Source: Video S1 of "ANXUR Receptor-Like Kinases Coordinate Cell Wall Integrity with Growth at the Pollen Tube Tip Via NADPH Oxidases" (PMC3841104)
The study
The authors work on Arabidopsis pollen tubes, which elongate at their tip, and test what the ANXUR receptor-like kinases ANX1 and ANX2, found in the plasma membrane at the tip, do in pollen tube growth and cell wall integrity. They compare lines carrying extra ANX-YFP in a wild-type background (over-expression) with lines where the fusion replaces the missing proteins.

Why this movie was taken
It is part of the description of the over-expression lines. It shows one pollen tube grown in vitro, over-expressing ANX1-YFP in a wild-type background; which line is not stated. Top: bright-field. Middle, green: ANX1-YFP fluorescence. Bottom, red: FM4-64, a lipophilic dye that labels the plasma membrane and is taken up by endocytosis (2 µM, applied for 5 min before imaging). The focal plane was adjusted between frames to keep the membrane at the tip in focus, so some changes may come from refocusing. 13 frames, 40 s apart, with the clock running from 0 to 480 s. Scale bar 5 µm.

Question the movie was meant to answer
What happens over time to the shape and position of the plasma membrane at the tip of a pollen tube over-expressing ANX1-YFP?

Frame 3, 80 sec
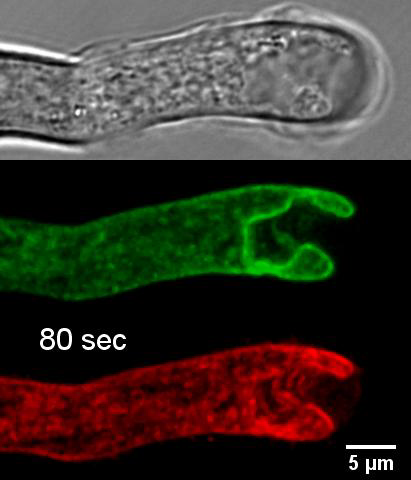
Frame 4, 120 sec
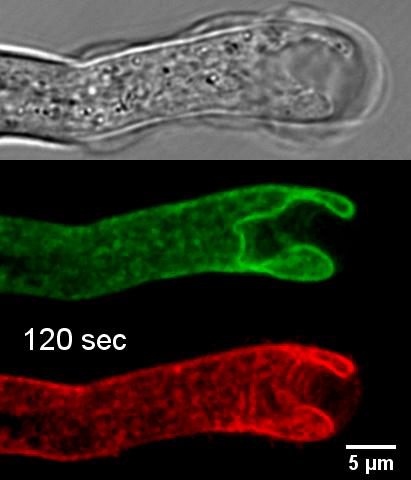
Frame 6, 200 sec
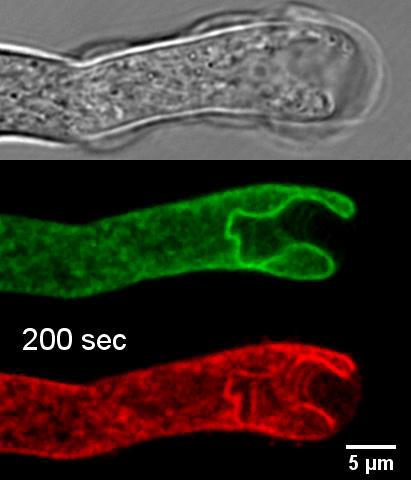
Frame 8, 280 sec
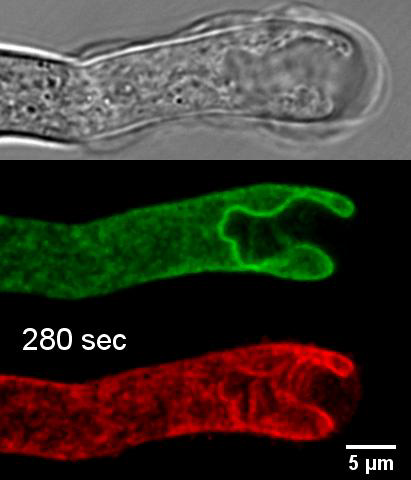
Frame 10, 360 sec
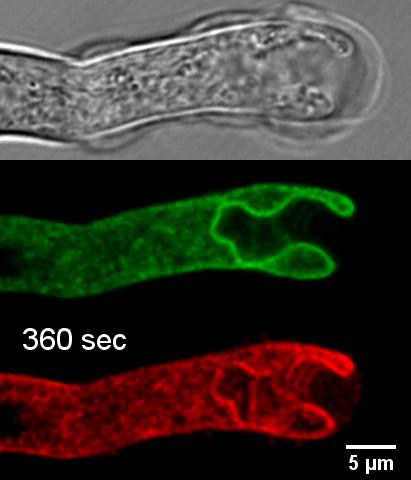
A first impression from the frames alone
A membrane-like septum stays behind as the tip membrane retreats, losing ANX1-YFP but keeping FM4-64. Seen: the strand appears close to where the floor stood at 0 s. It then keeps its place to the end while the floor withdraws several micrometres. Its early ANX1-YFP signal becomes very weak while FM4-64 stays clear. Known: FM dyes fluoresce strongly mainly in membrane or other hydrophobic surroundings. Inference: a sheet of plasma membrane or membranous residue may have been left in the secreted deposit, with ANX1-YFP lost by shedding, degradation, acid quenching of YFP or selective bleaching. The background mentions no membrane abandonment. A dye-binding wall layer, or a fold still attached outside the section, could also explain it.

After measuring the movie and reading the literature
Dye-stained line left where tip membrane stood
In the one stalled pollen tube filmed, a thin line stained by a membrane dye stays fixed close to where the tip membrane stood at the start while that membrane moves up to 5 µm inwards, and the line carries little tagged receptor; whether it is membrane, wall or an attached fold is untested.

The tests that would settle what this line is, a z-stack, electron microscopy, a second membrane marker or wall stains, cannot be run on a single-plane movie of one tube. What follows separates the sighting from its cause.

When pollen tubes over-expressing ANX1 stall, they keep secreting wall and the tip membrane grows inwards. In the one such tube filmed, something stays behind. A thin FM4-64-positive line holds x = 252-254 px in all ten frames from 120 to 480 s, while the median pocket floor moves 5.1 µm away; its lowest rows move only about 2 µm. Over most of its length the line lies within 0.3 µm of the floor at 0 s, but near its top it is up to 0.8 µm off. Dye and receptor peaks begin to part at 80 s.

The claim of losing ANX1-YFP needs narrowing. Much of the fall in green is the bright floor moving away. The band-averaged green-to-red ratio is near 0.2 from 160 s, against 0.75-0.89 for raw floor peaks, an approximate comparison; single rows reach 0.43. The line is receptor-poor once resolved. Most arcs nearer the tip have similar ratios, but none was seen to form.

The Methods say the dye was washed away after 5 min, which suggested a simple date line: wall present during the pulse is stained, later wall is dark. The red step across the strand fits that. But Fig 2A, right, looks by eye like the same tube earlier, already stained, with its floor nearer the tip. If so, the strand formed after wash-out and its dye came with or from the membrane. This is inference; registration was impossible. Fig 2A also cuts the other way: its arcs are clear in green and not in red, the reverse of the movie.

Two rivals remain strong. The line may be a hydrophobic wall lamina that took dye from the membrane. Or it may be an attached, receptor-poor fold: it meets the outline at both ends, green haze persists ahead of it, and it resolves as bright-field contrast jumps between 80 and 120 s.

The paper shows the line in Fig 2B without comment, describing inward growth and pectin deposits. The nearest principle I opened is plasmolysis in moss, where dyed membrane stays on the wall. What would be new is such a remnant inside fresh pollen tube wall. PIP5K papers were not reachable. None of three other movies has an invaginated tip.

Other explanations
1. Dye-binding wall lamina without bilayer (about 30%, a form of the left-behind lamina above). For: deposits are pectinaceous; outer cap is faintly red (16-30) with almost no green from frame 2 (0-2; 8 at frame 1). Against: strand is much brighter than the cap; bath dye was washed away. Not excluded.
2. Attached fold or step of the pocket roof or side wall (about 30%). For: strand joins the outline at both ends; bright-field wall contrast changes between frames 3 and 4 (upper wall minimum 37 to 90, frame correlation 0.42), as the strand resolves; deposit ahead of the strand keeps more green haze than new deposit behind it (23-24 against 11-19 in frames 10-13), as membrane above or below focus would give; green arcs in Fig 2A. Against: stays within 2 px through later frames; G/R well below the floor; sits where the floor was. A YFP-poor fold fits everything.
3. Dye-pulse date line: wall stained during the 5 min bath, later wall not (about 10%). For: new deposit behind the strand is darker in red than that ahead (38-53 against 68-85, frames 10-13), and the strand marks the 0 s floor. Against: Fig 2A apparently shows a stained earlier stage; steady retreat predicts a band, not a 0.6 µm line; the older cap is dim. Part of the red step is shared by the green haze.
4. Display, compression or channel-shift artefact (<3%): ten frames, no identical frames, channel offset 0-1 px.
5. Receptor exclusion, recycling, bleaching and acid quenching of YFP cannot be told apart.

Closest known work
Nearest for this tube: PMC3841104 (opened), which shows the strand without discussing it. Nearest for the principle: PMC7238208 (opened), moss plasmolysis, where FM4-64-labelled membrane stays on the wall as Hechtian strands and reticula when the protoplast retreats; that is osmotic, fast, and thread- or net-shaped. Left as new, if real: a line (perhaps a sheet) inside freshly secreted wall, poor in receptor, in an ANX1 over-expressing pollen tube. PMC9781077 (opened): fungal plasma-membrane macroinvaginations, tubular or lamellar, labelled by an FM4-64 analogue and matched to lomasomes by EM; not abandoned in wall. PMC6411373 (opened): transfer-cell wall ingrowths and FM4-64FX vesicle staining; no trapped lamina in passages read. PMC7284614 (Hechtian strands) and PMC6158268 (ANXUR recycling): abstracts only. The PIP5K over-expression papers with similar invaginations, cited by the source, were not retrieved, so they are unchecked.

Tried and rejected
Dye pulse as sole cause: weakened by Fig 2A, not excluded. Pure focus artefact: weakened by fixed position, not excluded. Progressive YFP loss in the strand: mostly falling flank from the departing floor. Repeat in other movies: no invaginated tip available. Numerical registration of Fig 2A to the movie: impossible, figure files not in the sandbox.

